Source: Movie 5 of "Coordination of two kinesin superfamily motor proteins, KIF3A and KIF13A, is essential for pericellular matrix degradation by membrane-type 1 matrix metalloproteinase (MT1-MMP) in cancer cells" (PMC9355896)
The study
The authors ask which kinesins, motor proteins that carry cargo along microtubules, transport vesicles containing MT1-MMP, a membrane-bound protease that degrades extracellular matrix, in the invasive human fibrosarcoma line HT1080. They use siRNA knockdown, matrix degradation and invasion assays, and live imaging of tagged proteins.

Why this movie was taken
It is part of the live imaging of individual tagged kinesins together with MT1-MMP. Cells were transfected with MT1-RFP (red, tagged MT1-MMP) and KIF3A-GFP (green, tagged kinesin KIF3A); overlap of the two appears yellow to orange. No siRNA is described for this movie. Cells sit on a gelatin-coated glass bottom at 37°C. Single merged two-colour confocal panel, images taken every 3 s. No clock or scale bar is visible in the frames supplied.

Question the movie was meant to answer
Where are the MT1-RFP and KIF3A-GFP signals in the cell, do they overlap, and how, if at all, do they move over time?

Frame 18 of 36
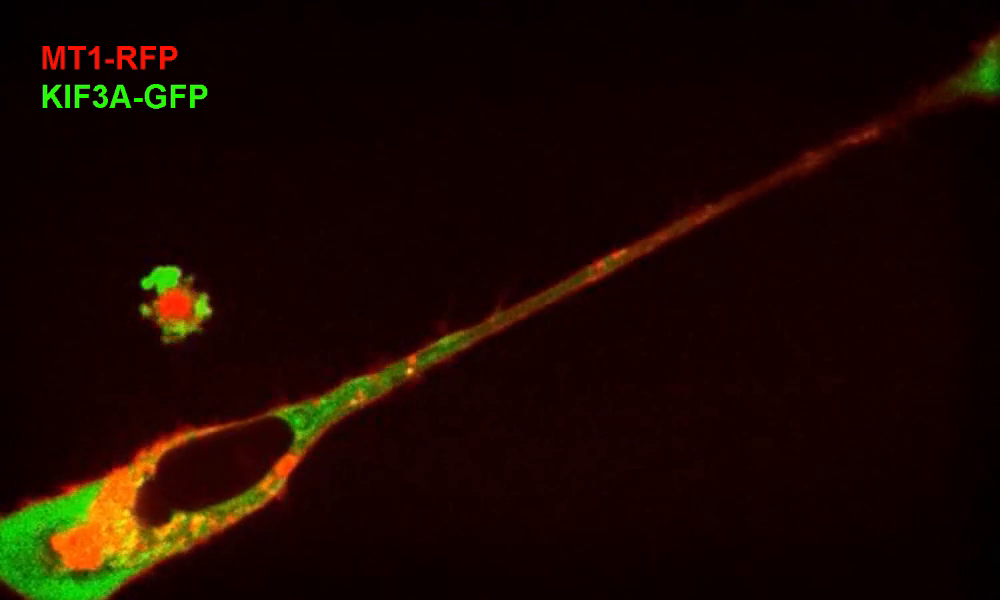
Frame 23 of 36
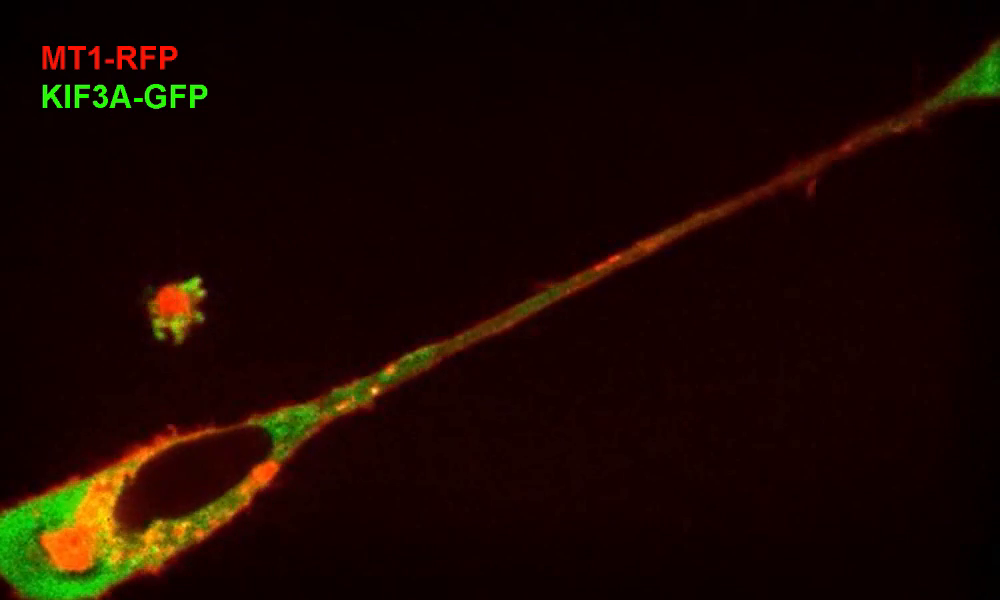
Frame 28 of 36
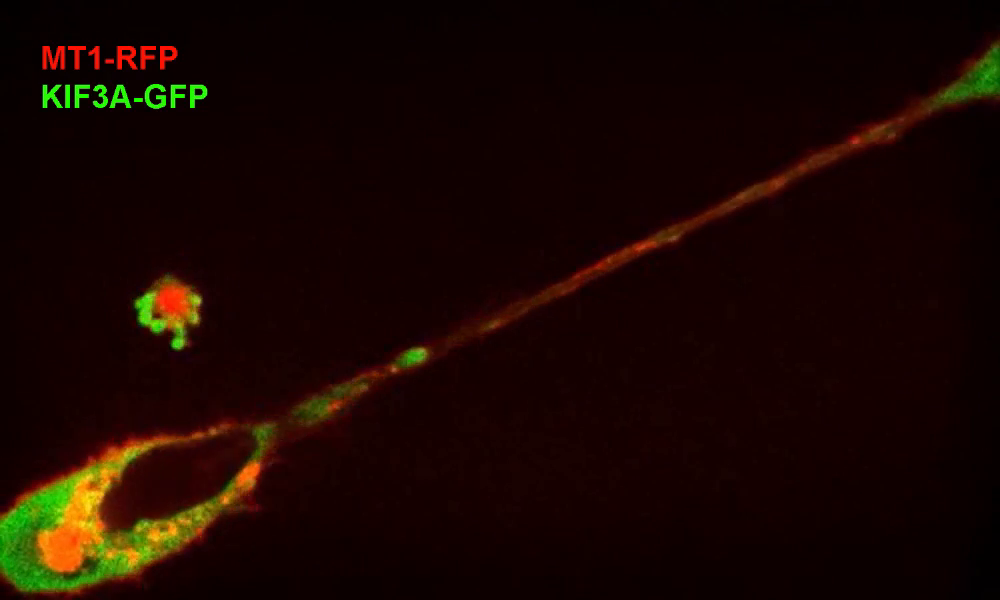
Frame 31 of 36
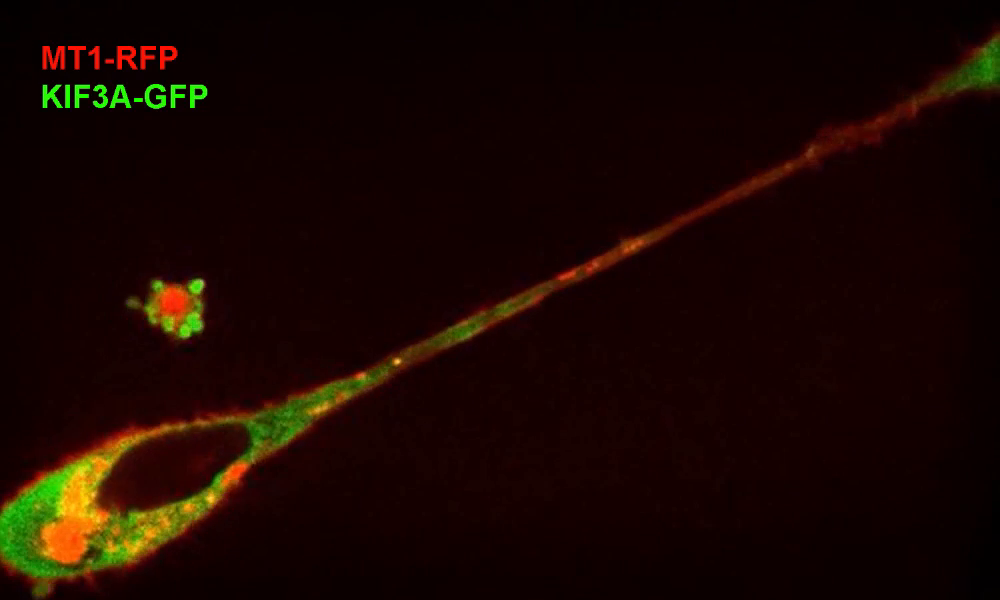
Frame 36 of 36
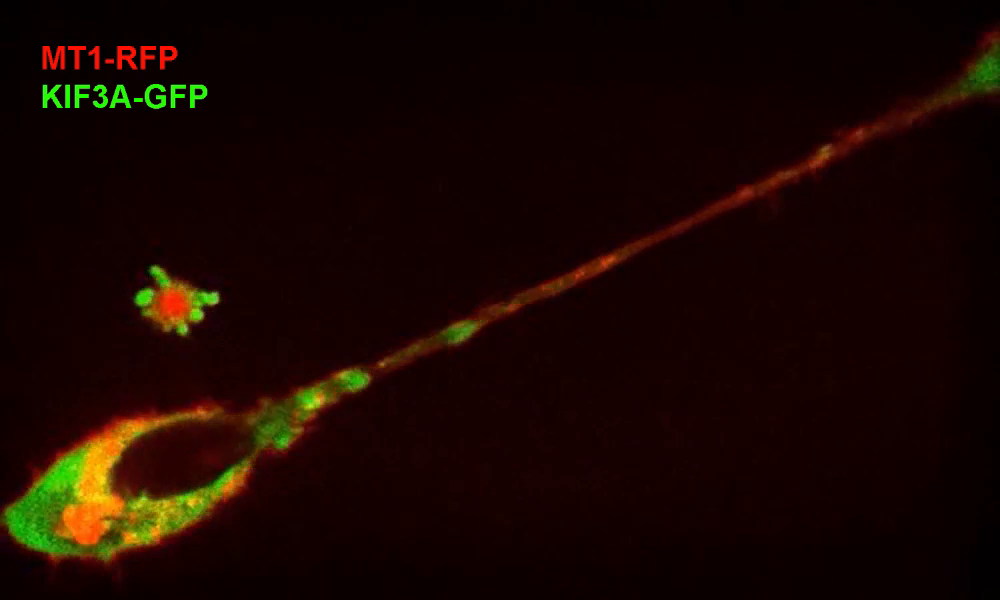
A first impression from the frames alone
The process base breaks into KIF3A-rich beads, becomes continuous again, then beads a second time under apparently opposite mechanical conditions. Seen: a continuous KIF3A-GFP taper is interrupted in frames 26-28 while the body retreats. It is continuous again in frames 29-33, turns lumpy in 34 and beads by 36 while the inner process shortens. Established: membrane tubes can pearl when tension rises or when the cortex or cytoskeleton weakens or contracts. Inference: because beading comes with both lengthening and shortening, a simple stretch threshold does not fit. A local, reversible cortical contraction or a microtubule/actin defect at the base is a better candidate. This would also intermittently close the path outbound carriers need. A dip out of the focal plane could mimic the first gap.

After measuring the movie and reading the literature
Apparent breaking cell arm mostly leaves focal plane
In one cancer cell, a thin arm seems to break into green beads and mend itself, but at most of the measured gaps its outer membrane stays about as wide while blurring and dimming, so the break is probably mostly the arm leaving the imaged slice; no depth images exist to prove it.

First, the limits. This is one cell, with one break-and-return event and one lumpy last frame. The test that would decide, a z-stack, does not exist, and the movie carries no marker for contraction, actin or microtubules.

The cell is retracting: its body slides back while a long, straight process stays held at the far end. The first reader saw the base break into green beads, heal, and bead again. The appearance is real.

In frames 26-28 green does not simply move from gaps into beads. It leaves the section: summed over the base it falls from 310 in frame 23 to 119 in frame 27, then jumps to 258 in frame 29. Red falls and returns with it, and the far process does not dim. A tube that pearls should pinch in its gaps. Counting positions where green more than halved, the red membrane band was within 5% as wide or wider in 14 of 24, and its edge was blurrier in 17 of 24. Diffuse red bridges the gaps. The simplest reading, inferred, is that the base moved vertically so the section grazed membrane and missed the lumen. The first reader named this alternative.

Some measurements go against it. Six of the 24 positions were over 15% narrower, most clearly x387 (14 and 12.5 against 26.5 px), though its reference frames hold a lobe. The lump has a red rim, is brighter than that stretch was before, and leaves a lobe in frames 29-30. A bulge or bleb probably adds to the effect, and an out-of-focus neck could look wide. Nuclear haze gave no independent sign of defocus.

Frame 36 conserves green (223 to 218) while redistributing it, which suggests real lumpiness. But narrowing appears in one width measure and not in the counted one, and nothing follows it.

The 'opposite mechanics' premise is weak: later inner shortening is plausible, but lengthening during the first gap depends on the punctum followed. Contraction, cytoskeletal defects and blocked traffic are untested. Nor are the beads shown to be KIF3A-rich; green fills the cytoplasm.

It repeats in 0 of 5 other movies, of which only Movie 6 is a fair comparison: its bridge thins gradually, with no abrupt change in 78 frames. The paper uses this cell for vesicle movement; Figure 5g shows a smooth process, and the supplements' time-lapse figure concerns other kinesins. Pearling of membrane tubes is already described (PMC7018976).

Verdict: mostly a focal-plane effect (about 70%) with ordinary lumpiness. Low interest.

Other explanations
1. Real reversible pearling or necking (about 20% as the main cause in f26-28). FOR: narrow x387; raised lump brightness. AGAINST: signal not conserved (310 in f23 to 119 in f27) and 14 of 24 gap positions not narrower. For f36 some genuine shape change is about 45%: green is conserved, but narrowing appears in one width measure and not in the other.

2. Blebs or a travelling bulge as a contributor (about 35%, compatible with the main explanation). FOR: green-rich, red-rimmed, off-axis lump in f26-27 persisting to f29-30. AGAINST: no outward growth in red width at the lump (23 px against 20-24.5).

3. Myosin contraction or actin/microtubule defect. No marker; untestable here. The stretch-threshold argument does not hold because the first episode is mainly optical and its stretch is ambiguous.

4. Stage-wide focus drift. Disfavoured: far process steady. Perinuclear green texture does decline over f23-36 (3.95 to 1.79), so slow drift may add, but it does not recover at f29.

5. Bleaching, splicing, saturation. Rejected: abrupt recovery, all gap frames distinct.

6. Blocked transport. No vesicle was shown stopping at a neck; untested.

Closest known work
Nearest opened: PMC7018976 (passages): modelling of beaded membrane nanotubes, reviewing tension- and protein-driven pearling. Same: beads on a thin cell tube. Differs: theory, thinner tubes, no break-and-mend cycle. What would be left as new: only a reversible version in one undrugged HT1080 process, which these data do not establish. So nothing firm is left.

Abstract openings only: PMC5660205, axons keep circumferential tension by actin and myosin, with diameter changes on disruption; neurons, perturbed. PMC7190353, axon stretch and actin-spectrin lattice. PMC6863396, membrane tension and RhoA at the retracting rear. PMC10778383, induced blebbing in HT1080; makes blebs a plausible contributor.

Memory only, a lead and not a test: pearling of cell tubes after actin loss and beading of axons; searches 34 and 35 did not retrieve those papers.

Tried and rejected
Fixed-threshold red width: saturates near the body and is contaminated by the yellow circle of f8-14; replaced by half-maximum and half-median widths. Half-median width fails in places (63.5 px at f25 x520). My earlier claim of about 20% narrowing in f36 was weakened after the counted test found none. Debris green correlation is flat from lag 1 to lag 10 (0.69 to 0.68): hints at an interval longer than 3 s, not proof. Lateral bending is small (3-7 px) and does not mark the gap. Nuclear interior haze is nearly constant (25-27.6): no independent focus signal, which neither supports nor excludes a dip at the base. Punctum identity across f27-29 is ambiguous, so inner stretch is unsettled.

